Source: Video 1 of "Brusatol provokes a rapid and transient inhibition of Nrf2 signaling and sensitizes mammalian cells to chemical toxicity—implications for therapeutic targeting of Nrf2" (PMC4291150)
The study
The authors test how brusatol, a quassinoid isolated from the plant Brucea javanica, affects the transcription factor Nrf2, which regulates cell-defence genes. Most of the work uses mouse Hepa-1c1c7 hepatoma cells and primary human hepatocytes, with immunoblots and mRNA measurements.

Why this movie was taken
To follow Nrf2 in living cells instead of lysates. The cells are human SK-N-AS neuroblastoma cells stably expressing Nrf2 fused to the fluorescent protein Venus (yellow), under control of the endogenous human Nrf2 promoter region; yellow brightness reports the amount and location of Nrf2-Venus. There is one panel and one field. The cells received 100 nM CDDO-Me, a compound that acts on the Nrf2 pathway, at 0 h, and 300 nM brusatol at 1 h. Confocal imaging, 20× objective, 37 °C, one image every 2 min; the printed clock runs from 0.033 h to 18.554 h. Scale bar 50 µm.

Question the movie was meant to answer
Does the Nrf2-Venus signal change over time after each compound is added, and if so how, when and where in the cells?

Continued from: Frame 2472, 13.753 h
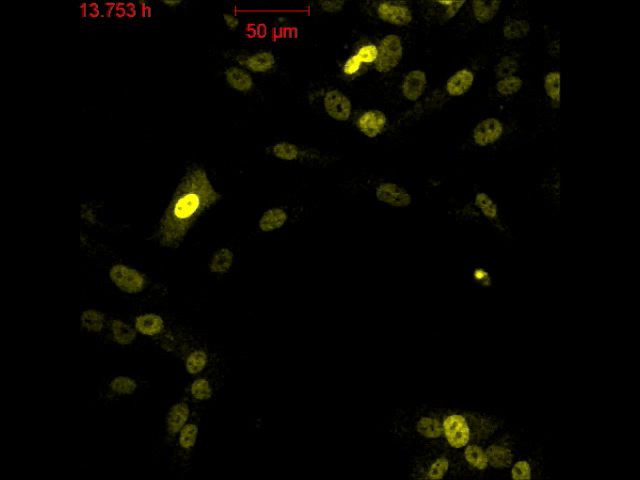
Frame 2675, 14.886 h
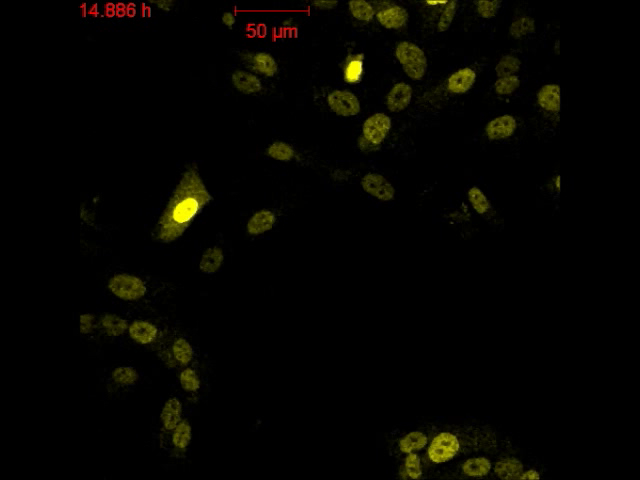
The cells still hold their recovered Nrf2 pool near steady state almost fourteen hours after brusatol. Nrf2-Venus stays nuclear around dark, probable nucleoli, with no shared rise or fall, so synthesis and degradation remain nearly matched. The strongest responder's cytoplasm narrows but its nucleus stays very bright.

The two-lobed nucleus, or pair, stays joined until at least 14.686 h, then appears at 14.886 h as one compact bright body with a dimmer cap. The lobes may have stacked or fused in projection as the cell turned, or the cell may be contracting, perhaps early in death; daughters have not separated.

The lumpy nucleus becomes a smooth oval while a dim body emerges beside it, supporting overlap. The presumed dead-cell remnant drifts about 25 µm toward a nearby cell, then vanishes between 14.486 and 14.686 h. It probably detached or left focus; that cell's nucleus does not brighten, and engulfment is not visible.

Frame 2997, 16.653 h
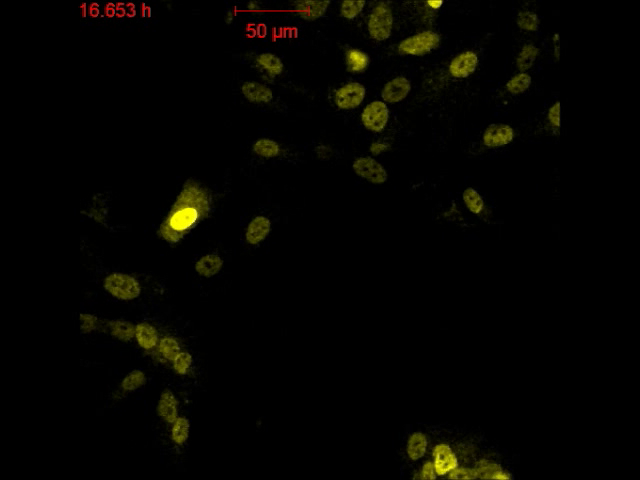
The cells still hold their recovered Nrf2 pool near steady state more than fifteen hours after brusatol. Nrf2-Venus stays nuclear around dark, probable nucleoli, with no shared rise or fall, so synthesis and degradation remain nearly matched while cells crawl and regroup. The strongest responder draws in its pointed upper end and becomes more compact, but its nucleus stays near the display limit. In the lower group, a bright nucleus becomes narrower and more angular as its neighbours crowd, so its unevenness probably reflects shape rather than new Nrf2.

The formerly two-lobed cell does not recover its earlier form. It briefly shows unequal parts again at 15.186 h, fades to a blurred patch by 15.753 h, then brightens and dims as a compact body without clear nucleoli. This favours a rounded, perhaps dying cell moving through the focal plane over division; its fluctuations are a poor guide to Nrf2. The dim body beside the smooth oval nucleus separates from it, further supporting overlap.

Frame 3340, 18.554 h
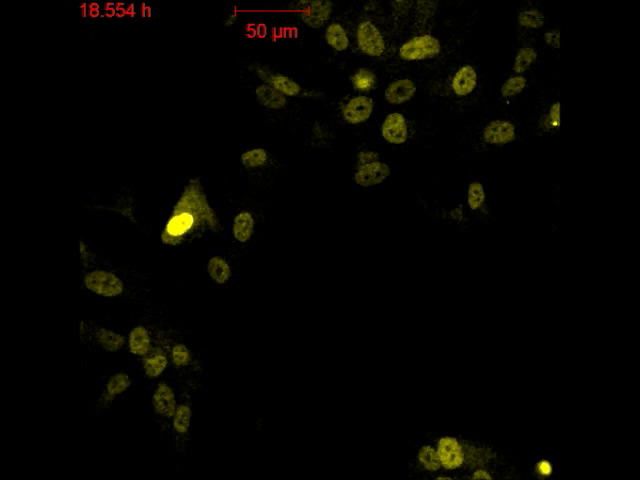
The cells end the recording still holding their recovered, mostly nuclear Nrf2 pool, about 17.5 h after brusatol. Nrf2-Venus shows no shared rise or fall, so synthesis and degradation remain nearly matched. Brusatol's suppression was therefore transient, with no second fall, although without a CDDO-Me-only field the movie cannot say how much CDDO-Me supports this late level.

The cells remain motile: the strongest responder re-extends its pointed upper end while its nucleus stays saturated, and the lower-left group loosens. One bright nucleus becomes lumpy near 17.6 h, then oval again without lasting gain. The angular nucleus in the lower group rounds up as its neighbours move away, supporting the crowding explanation.

The formerly two-lobed cell stays compact and hazy, dimming without daughters, which further favours dying over division. A round, intensely bright body appears at the lower margin by 17.620 h and shifts slightly inward, probably another rounded or dying cell rather than a newly induced one.

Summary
Nrf2 abundance in these cells reflects a race between continuous synthesis and rapid degradation, normally driven by Keap1, and the protein that survives enters the nucleus. At 0.033 h the cells held a small, unequal, mostly nuclear pool of Nrf2-Venus. From about 0.25 h, after CDDO-Me and before brusatol, most nuclei filled, as expected if Keap1 could no longer dispose of new protein; a typical nucleus reached about three times its start by 1.1-1.2 h. About 20 min after brusatol (1.3-1.4 h) the fusion began to fade in place with a half-time of roughly 25-30 min, and by 2.8 h nearly all nuclei were below their starting level. This fits supply cut off, probably at translation, although faster degradation would look the same. The low point came at about 3.2-3.4 h, despite any CDDO-Me still present. The cells then slowly rebuilt a mostly nuclear pool, at first barely detectably. The rise slowed from about 9-10 h and levelled by about 11-12 h at roughly four-fifths of the CDDO-Me peak in typical nuclei, then held with little change to 18.554 h while cells kept migrating. Suppression was therefore transient, and recovery probably reflects returning synthesis.

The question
Nrf2-Venus changes over time after both additions. It rises in nuclei from about 0.25 h after CDDO-Me, falls from 1.3-1.4 h after brusatol without a matching cytoplasmic gain, bottoms out near 3.3 h, then recovers over many hours and holds. The strongest responder also gains cytoplasmic signal late, but the fusion remains mainly nuclear. Frames at 0.033, 1.217, 2.850, 4.017, 11.686 and 18.554 h show this sequence. The movie answers when, where and in which direction clearly, but cause and mechanism only partly. A fall below the starting level makes a merely fading CDDO-Me response unlikely, but without single-compound or untreated fields the movie cannot exclude other declines, separate blocked synthesis from faster degradation (both proposed for brusatol, PMC9496058), or explain the late level. Focus and autofluorescence limit measurement at the low point, and saturation hides changes in the brightest nucleus near both maxima.

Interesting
First, the strongest responder starts bright, retains nuclear signal longest, recovers among the first and ends far above its neighbours. Its Nrf2-Venus decays with a half-time of about half an hour, within its neighbours' range of roughly 17-43 min, so slower degradation is not needed to explain the persistence; it may carry more reporter or synthesise more Nrf2. The persistence is certain, its cause unknown. Single-cell tracking with a reference fluorophore, reporter mRNA FISH and Keap1 staining would test this.

Second, recovery begins about two and a half hours after brusatol but takes many hours, much longer than the first rise, and levels off without an obvious later fall. Brusatol may be inactivated slowly while CDDO-Me still protects new Nrf2. I am confident of the timing but not the explanation. Washout, re-dosing, single-compound controls and nascent-protein labelling would separate these.

Third, a few cells probably die: a nucleus in the small cluster condenses and fragments by about 10.3 h, leaving a remnant that later drifts away, and the two-lobed cell contracts at about 14.8 h. This may be background loss or drug toxicity; confidence is moderate for death, low for cause. Caspase and membrane-integrity dyes in treated and untreated fields would help.

